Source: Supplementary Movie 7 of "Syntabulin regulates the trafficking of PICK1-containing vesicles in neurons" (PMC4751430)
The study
The authors express tagged PICK1, a peripheral membrane protein that binds synaptic receptors, alone or with syntabulin in COS7 cells and cultured rat hippocampal neurons, film it live, and test whether syntabulin affects where PICK1 is and how it behaves.

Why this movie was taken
It shows PICK1 expressed without added syntabulin, in the dendritic part of a neuron; companion movies show axons, with or without co-expressed syntabulin. Dissociated rat hippocampal neurons were transfected with GFP-PICK1 on day 5 in culture and imaged on day 10 in a buffered salt solution (pH 7.4) containing TTX and picrotoxin. Single panel, one channel in greyscale: brightness reports GFP-PICK1. No drug is added during the film. Fluorescence microscope with 60x objective and CMOS camera; one frame every 5 s for 5 min (61 frames). No clock or scale bar is visible in the frames checked.

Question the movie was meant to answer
How is GFP-PICK1 distributed in the dendritic part of the neuron, and what, if anything, does its signal do over 5 min?

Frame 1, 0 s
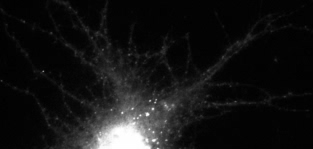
The neuron here is a rat hippocampal cell ten days in culture, a stage when dendrites are branching and synapses are still forming. It expresses GFP-PICK1, a protein whose PDZ domain binds the tails of synaptic receptors such as the AMPA receptor subunit GluA2, and whose BAR domain binds curved membrane. From other work, PICK1 dimerises and associates with vesicles that help traffic those receptors, so the tagged protein can be either dispersed in cytosol or concentrated on membranes. Syntabulin links cargo to kinesin-1, which walks toward microtubule plus ends. No syntabulin is added here, so the film tests what PICK1 does with only whatever the neuron makes itself, while TTX blocks action potentials and picrotoxin blocks GABA-A receptors.

At the start, the neuron holds most GFP-PICK1 in and around the soma, which is saturated, partly because it is thick. A diffuse pool fills the flat cytoplasm around it and thins into the branching dendrites. Discrete bright puncta gather mainly on one side of the soma, with fainter ones dotted along the dendrites. The puncta are probably PICK1 on vesicles or endosomes, though overexpressed protein could also aggregate. One frame cannot show whether they move.

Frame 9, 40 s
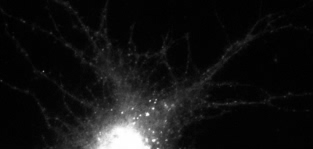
The neuron keeps its GFP-PICK1 puncta in place over these 40 s. The bright puncta beside the soma, including the largest one and the close group further out, hold the same positions relative to each other, and so does the bright spot on a thin dendrite far from the soma. None visibly splits, fuses or disappears.

In other work, kinesin-1 carries cargo at roughly 0.5 to 1 µm/s, so a sustained run would cover tens of micrometres in this time. The bright puncta are therefore not on such runs. They are probably held by the cytoskeleton or by other membranes, but immobile aggregates would look the same, so this does not settle what they are. Faint, fast carriers could escape detection against the diffuse signal at 5 s sampling.

The diffuse pool keeps its gradient from soma to dendrites. That steady pattern does not mean its molecules are still, because diffusing or exchanging GFP-PICK1 would leave it unchanged.

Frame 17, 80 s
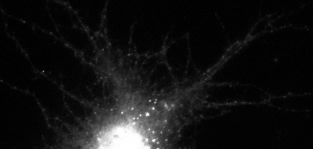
The neuron still holds its bright GFP-PICK1 puncta in place, now for 80 s. Beside the soma, the largest punctum, the short row next to it and the close trio further out keep the same spacing in every frame, as does the bright spot on the distant dendrite. None merges, divides or sets off into a dendrite. Brief vesicle pauses would probably have ended in at least some of them by now, so lasting anchorage or aggregation becomes more likely, though this still does not separate the two.

The diffuse GFP-PICK1 in the cytoplasm and dendrites looks slightly dimmer, and a small darker patch inside the soma shows more clearly as the saturated area recedes. Because the dimming is widespread and no region visibly gains signal, photobleaching is a likelier cause than PICK1 moving elsewhere. The patch was already faintly present, so it is probably an organelle or part of the nucleus with less PICK1, not a new structure.

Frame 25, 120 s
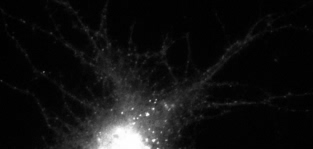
The neuron still holds its bright GFP-PICK1 puncta beside the soma in place, now for two minutes, but the bright spot on the distant dendrite makes a small move of its own. Between about 85 and 95 s it shifts toward the soma along its dendrite by most of its own width, then slips partly back, while the neighbouring dendrite stays still. A motor on a sustained run would have carried it many times further, so this looks like a tethered membrane or a spine-like structure jostling on a short leash. An immobile aggregate fixed to the cytoskeleton would be less likely to do this.

In the small irregular cluster beyond the trio, the edge facing the trio begins to stand apart from the bright core, which could be an early sign of membranes parting.

The puncta lose only a few per cent of their excess signal, while the diffuse pool loses about a tenth, and somewhat more in the thin dendrites. PICK1 is therefore not visibly being released from puncta into the cytosol. Bleaching would be expected to hit bound and diffuse GFP alike, so fading out-of-focus background may add to it; slow net binding to puncta is possible but not shown. Along the dendrites, no bright carrier can be followed travelling outward or back, although faint ones could be missed.

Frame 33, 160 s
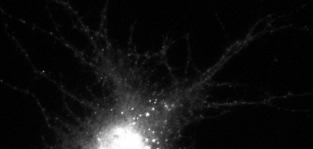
The neuron rearranges a little GFP-PICK1 locally while its overall pattern stays the same, now for 160 s. In the outer cluster, a small punctum on the side facing the trio comes to stand apart from the bright core: the signal between them falls, a gap opens and the core edges away. The two are then separated by a little more than one punctum's width. This could be a vesicle pulling away from a larger membrane or two overlapping vesicles moving apart; it does not start a run.

The spot on the distant dendrite, after another small excursion toward the soma, returns close to where it began. Such out-and-back motion fits a tether or a confined space better than motor-driven transport. The largest punctum, the row beside it and the trio hold their spacing, and many fainter dendritic puncta can be matched from start to end, so the lack of sustained transport is not limited to the bright ones near the soma.

A small untethered vesicle would probably wander by more than a punctum's width in this time, so most of these structures are probably tethered, or too large to diffuse freely in crowded cytoplasm. Large endosomes and aggregates both remain possible. The diffuse pool fades slightly further with no compensating gain elsewhere.

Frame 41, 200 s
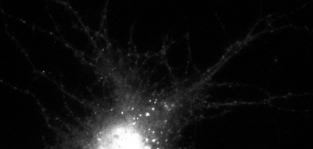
The neuron again makes no long-range move of its GFP-PICK1, now for 200 s. The row beside the soma and the trio keep their spacing, and none of these puncta starts a run into a dendrite. In the outer cluster, the small punctum remains separate from the core, so the gap was not a brief flicker; yet the punctum does not travel away, which suggests both are still held nearby. The largest punctum keeps its slightly lobed outline, so it may be several membranes held together or one irregular aggregate, and no part of it buds off.

The recording conditions may contribute to this quiet. In other work, NMDA receptor stimulation transiently increases PICK1 dimerisation in neurons, and calcium influx lets PICK1 form membrane tubules (PMC9201945). Here TTX blocks action potentials and no stimulus is given, so the neuron probably has little drive to redistribute PICK1 through that route. The stillness therefore describes a resting cell and does not show that PICK1 is unable to move.

Since the start, the diffuse pool has lost roughly a sixth to a quarter of its signal, most in the thin dendrites, while the puncta have lost only about a tenth or less. The bound PICK1 is therefore well retained. Bleaching with fading background is a likely cause, though some net capture by the puncta cannot be excluded.

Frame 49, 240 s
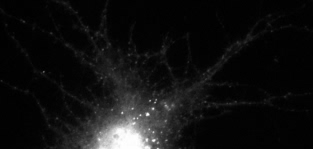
The neuron still leaves its GFP-PICK1 puncta in place, now for four minutes. The largest punctum, the short row next to it and the trio keep their spacing, and the small punctum in the outer cluster stays beside the core, though it is now less sharply resolved. On the distant dendrite, the bright spot again edges toward the soma by a fraction of its width and stays there, within the range of its earlier excursion.

The stillness applies to inward as well as outward transport. In other work, dendritic microtubules have mixed polarity, but kinesin-1 prefers the stable ones whose plus ends point to the soma, so in dendrites it tends to carry cargo inward (PMC5746200). Kinesin-1 would thus be a poor way to send PICK1 out into dendrites, while dynein could walk either way. Neither kind of sustained run appears among the bright puncta. If each is about half a micrometre wide, a typical diffraction-blurred size, net drift has stayed below a few nanometres per second, far slower than either motor. Motors could still be bound but inactive, or outweighed by tethers.

The diffuse pool barely fades in this interval, so the earlier loss has nearly levelled off, and there is still no evidence of redistribution.

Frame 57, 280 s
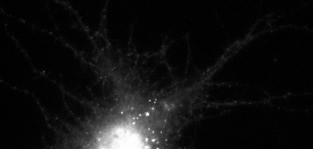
The neuron ends this interval with its GFP-PICK1 still in the same two pools, a diffuse one graded from soma to dendrites and a punctate one that has now stayed nearly in place for 280 s. The largest punctum, the row beside it and the trio keep their spacing, and no bright punctum starts a run in either direction.

So without added syntabulin, whatever motors and adaptors this neuron supplies do not visibly drive long-range transport of its bright PICK1 puncta. That could mean tethering, inactive motors or aggregation, and one cell cannot show which, or whether syntabulin is the missing factor. Stillness alone does not argue against endosomes: in other work, dendritic endosomes include stationary ones as well as ones that move both ways (PMC5585371).

From about 255 s the dendrites, the outer cluster and the distant dendritic spot blur progressively, while the largest punctum and the trio stay sharp. A focus drift explains this best, with the puncta lying at different depths. The spot's fading is therefore not evidence that PICK1 left it, and the fate of the small separated punctum can no longer be followed reliably.

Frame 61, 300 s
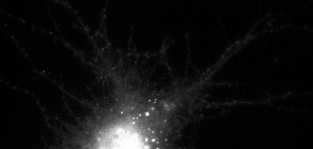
The neuron completes five minutes without visibly redistributing its GFP-PICK1 over long distances. The largest punctum, the row beside it and the trio still keep their spacing, and no bright punctum sets off along a dendrite.

The whole film therefore answers the question for this cell: PICK1 sits in a diffuse pool that thins from soma to dendrites and in puncta that nearly all stay put. Movement is limited to local adjustments, namely the back-and-forth shifts of the bright spot on the distant dendrite and the small punctum that came to stand apart in the outer cluster. The diffuse pool probably holds mobile molecules, which this film cannot track, while the puncta are probably tethered membranes or aggregates. The local movements fit membranes on short tethers somewhat better than inert aggregates. A membrane marker would help tell those apart. Rare or faint carriers also remain possible.

The dendrites, the outer cluster and the dark area inside the soma soften further in these last frames while the bright puncta near the soma persist, which fits a continuing focus drift, not PICK1 leaving the dendrites. Whether syntabulin would change this behaviour still depends on the companion movies, and those compare axons.

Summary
This cultured hippocampal neuron divides GFP-PICK1 between a diffuse pool and discrete puncta. From other work, PICK1 links receptor tails to curved membrane and associates with early and recycling endosomes (PMC4210090), so the puncta are probably vesicles or endosomes, although overexpressed protein can also aggregate. At 0 s, the soma is saturated, the diffuse pool thins into the branching dendrites, bright puncta gather beside the soma and fainter ones dot the dendrites.

From 0 to 300 s nearly all bright puncta keep their relative positions and none starts a sustained run. Two local changes stand out. The bright spot on a distant dendrite shifts toward the soma by most of its own width at 85 to 95 s, returns by about 160 s and later edges in again. In the outer cluster, a small punctum comes to stand apart from the core between about 100 and 160 s and remains beside it until focus is lost. Kinesin or dynein would carry cargo tens of micrometres in a minute, so these puncta are probably tethered, attached to inactive motors, or too large to diffuse freely. TTX silences action potentials, which may reduce any drive to redistribute PICK1.

The diffuse signal loses about a sixth to a quarter by 200 s, then nearly levels off, with no visible gain elsewhere; the puncta lose only about a tenth or less. Bleaching with fading background probably explains this, though net capture by puncta is not excluded. From about 255 s, a focus drift blurs the dendrites.

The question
In the dendritic part of this neuron, GFP-PICK1 is both diffuse and punctate. The diffuse pool is strongest near the soma, and puncta lie beside the soma and along the dendrites. Over 5 min the bright puncta make no long-range moves, with only small confined shifts and one local rearrangement, and the overall distribution does not visibly change.

The movie answers clearly for bright puncta in this cell, as comparing 0, 80, 160 and 240 s shows, but only partly for PICK1 as a whole. Carriers as faint as the weaker dendritic puncta could be missed at 5 s sampling, and exchange within the diffuse pool is invisible. It cannot show syntabulin's effect. In the companion axon film with full-length syntabulin, at least one PICK1 punctum makes repeated runs, and none is evident in the axon film without it, but an axon is not a fair control for a dendrite: in other work kinesin-1 tends to run toward the soma in dendrites (PMC5746200).

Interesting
The neuron gathers its brightest resolved PICK1 puncta on one side of the soma, near the base of a thick dendrite. This could mark a polarised Golgi or recycling compartment feeding that dendrite. The meaning is a guess, and the asymmetry itself is incomplete evidence because the soma is saturated and cut off by the field. Co-imaging Golgi, Rab11 and EEA1 markers across the whole soma, at lower PICK1 expression, would test it.

The small punctum parting from the outer cluster could be membrane fission, or two vesicles that merely overlapped at first. I am fairly sure the gap opens, because neighbouring puncta stay sharp then, but unsure of the cause. Faster, higher-resolution imaging with a membrane marker would tell.

The fainter dendritic puncta mostly stay put, so some could be PICK1 held at young synapses; the distant spot's short excursions could be a spine or a tethered endosome. I am fairly sure of the motion but unsure of the identity. PSD-95 and synaptophysin labelling would identify synapses, and photobleaching recovery would measure exchange.

One member of the close trio dims more than its neighbours at 280 to 300 s. It kept pace with them until 240 s, and other puncta fade as focus drifts, so a different depth is likelier than loss of PICK1. Repeated z-stacks would settle it.

